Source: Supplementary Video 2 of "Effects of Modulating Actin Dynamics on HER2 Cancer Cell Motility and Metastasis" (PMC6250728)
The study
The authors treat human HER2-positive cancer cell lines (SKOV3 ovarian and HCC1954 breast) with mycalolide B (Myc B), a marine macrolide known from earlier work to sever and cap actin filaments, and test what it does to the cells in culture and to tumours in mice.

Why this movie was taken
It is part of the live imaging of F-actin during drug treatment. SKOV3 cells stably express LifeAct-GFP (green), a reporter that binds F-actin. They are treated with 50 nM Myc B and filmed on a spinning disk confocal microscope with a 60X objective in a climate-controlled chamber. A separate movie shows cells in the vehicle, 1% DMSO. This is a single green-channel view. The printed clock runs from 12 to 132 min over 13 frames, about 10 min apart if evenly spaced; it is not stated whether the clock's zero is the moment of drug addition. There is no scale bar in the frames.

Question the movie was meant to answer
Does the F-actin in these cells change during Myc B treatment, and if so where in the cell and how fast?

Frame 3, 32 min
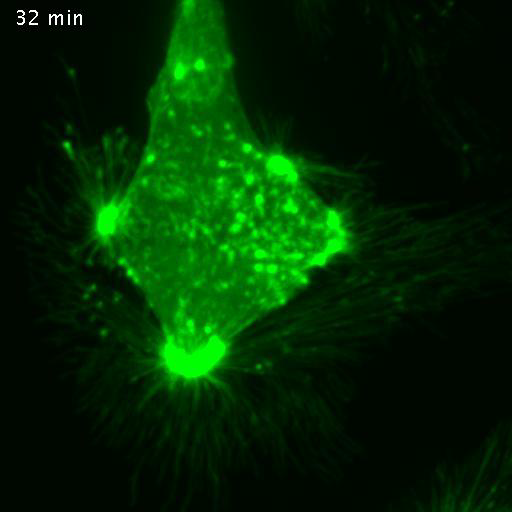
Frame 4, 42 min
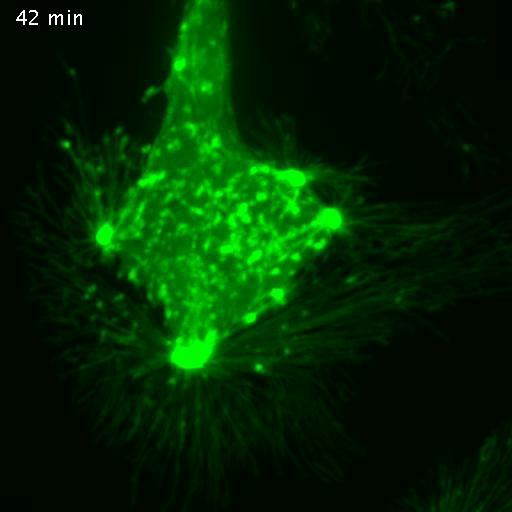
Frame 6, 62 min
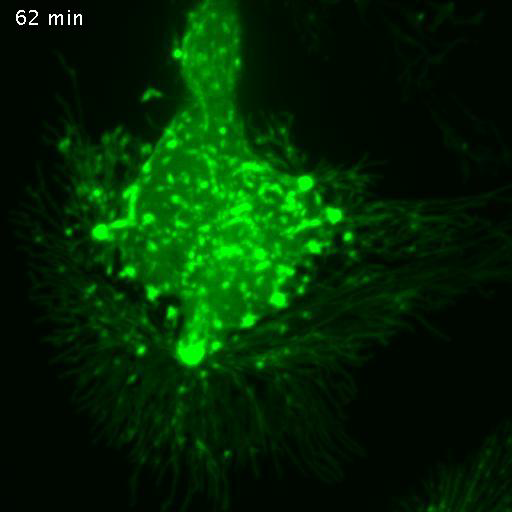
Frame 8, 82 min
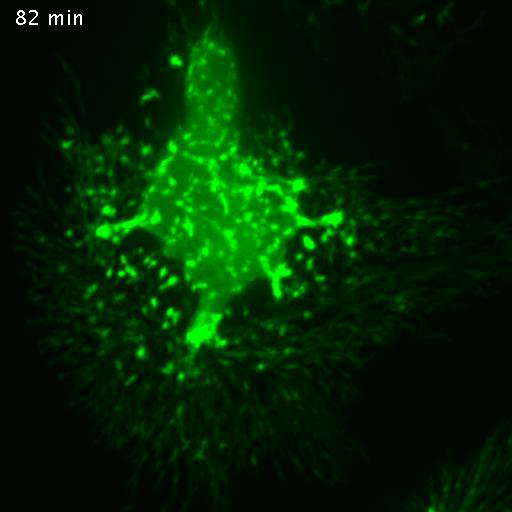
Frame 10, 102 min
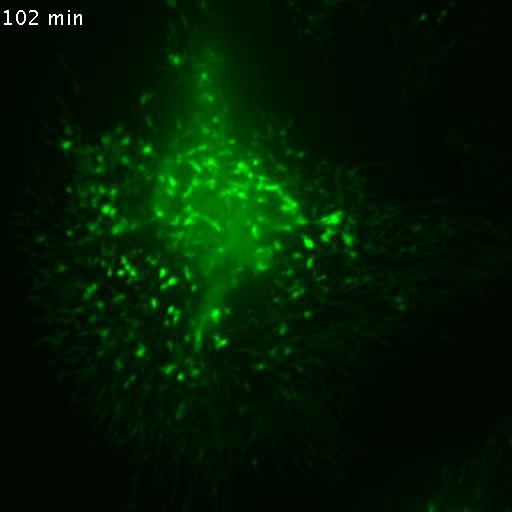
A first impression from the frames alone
The second retreat seems to open as rounded, actin-rimmed gaps, like dewetting holes. Seen: from about 52-62 min a dark pocket appears beside the lower focus. By 72 min several rounded voids scallop both flanks, bordered by the body on one side and by clumps or bridges on the other. By 82 min they have merged into open ground dotted with islands. The first retreat (12-42 min) looked different, with smooth straight or inward-bowed edges strung between foci. Inference: once the cortex is cut, the thin cell sheet may fail locally, with holes opening and coalescing, instead of being pulled in as one edge. Established: cells with reduced actomyosin contractility can open transcellular apertures that have been described as dewetting. The notes say only that flanks withdrew and left islands. The unresolved point is whether the voids were closed holes through the cell or just deep bays.

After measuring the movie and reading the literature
Drug-treated cell edge retreats in scalloped bays
In one cancer cell treated with an actin-cutting drug, a second wave of shrinking opens rounded voids a few micrometres wide along its edge and leaves bright clumps behind; two of four measured voids were plainly open to the outside when first seen and the other two were nearly ringed, so closed holes are neither shown nor ruled out.

Two checks the interpretation needs cannot be run on this movie: a membrane label to show bare glass, and images fast enough to catch a hole before it breaks out. A third, whether stuck clumps pin the edge, came out negative.

What is seen, in one cell: it shrinks in two waves. The first (12-42 min) draws the margin in as fairly smooth edges between bright actin foci. It nearly stops at 42-52 min, then the flanks give way again, losing 4221 and 3703 px in the two intervals from 62 to 82 min. This time the edge is scalloped. Three voids of about 4-5 um and one of 1.6 um were measured; they merge into ground dotted with bright clumps. Drift and saturation do not explain them. The reader's description of place, time and shape is sound.

The hole reading splits the voids evenly. Two of four were open when first seen: the pocket beside the lower focus is a notch by 32-42 min, and the lower right one is an arc. The other two were nearly ringed, with body-level signal in about 96% of directions. All four still had an escape path of 40-61 grey levels, near the fibre carpet and below the body's 88. No enclosed region was found in frames 1-10, although painted holes were caught in 10 of 15 placements. A bridge thinner than about 0.5 um could be missed. Closed holes are therefore not shown, and not excluded for two voids.

A continuous actin rim is not confirmed: two clean void edges look like first-retreat edges, while a vehicle cell gives a clear rim. Two other spots with higher values contain bright clumps.

My first explanation, pinning by adherent clumps, did not survive. Edges near clumps receded no less than edges elsewhere, and only 2 of 8 clumps stayed put while the voids opened. Clumps left outside are then mostly static, 10 of 16 and 18 of 24 within 3 px. So uneven retraction by open bays, leaving clumps behind, is the most likely account; what makes it uneven is untested.

Rounded voids were not seen in the 25 nM or vehicle movies, though a 25 nM still shows a later second shrinkage with clumps outside the body. The paper reports collapse and aggregates and shows the first pocket uncommented in Fig 3B. The nearest opened paper shows lamella shrinkage under other actin inhibitors. New here is only the scalloped form, in one cell.

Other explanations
1. Dewetting-like closed holes that break out within 10 min. For: B and G (2 of 4) nearly ringed, G barrier above carpet level; thin bridges can escape the test. Against: A and C (2 of 4) open when first seen, no enclosed region detected, no continuous rim at B or C. About 20%, for B or G only. Needs faster imaging and a membrane label; cannot be run here.
2. Voids covered by thin, LifeAct-poor cytoplasm. For: no membrane label; dark LifeAct patches lie inside an intact DMSO cell (minimum 37-51, background 1). Against: floors of A-C at frame 7 (14-25) match ground between fibres (10th percentile about 19). About 12%.
3. Clumps pinning the edge: see best explanation; not supported.
4. Drift, saturation, defocus: excluded for frames 5-8.

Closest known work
Nearest: PMC12386929, opened. Cytochalasin D or latrunculin B partly shrink lamellae while small focal adhesions remain at the margin; full retraction goes with adhesion loss. Same: retreat under actin loss. Differs: other drugs and cells; bays not described in passages read.
PMC5490010, opened: endothelial transcellular tunnels as 'cellular dewetting', enclosed, with F-actin build-up and an actomyosin cable. Neither enclosure nor a cable is shown here.
PMC10959525, opened: tunnels after RhoA inhibition depend on membrane tension and reduced height. Same caveats.
PMC6525181, opened: mycalolide A in HeLa, rapid filament loss and rounding; released actin mostly diffuse.
PMC12528690, opened: retracting apoptotic cells leave F-actin-rich footprints. Resembles the islands; no death marker here.
Left as new: only the scalloped form of the second retreat in one Myc B-treated cell.

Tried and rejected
Fixed-threshold hole counts: many 'holes' at 35-45 in every frame, many between retraction fibres, so no test of enclosure. Pinning by clumps: tested and dropped as a cause. Directional ringing counts isolated clumps, so it overstates closure; A at frame 7 scores 100% while its escape path is only 44. Enclosure was not measured in Video 1, whose interior is dark in LifeAct; its edge concavity was measured instead and is not specific. Radius-against-time fits are impossible with one or two frames per void.

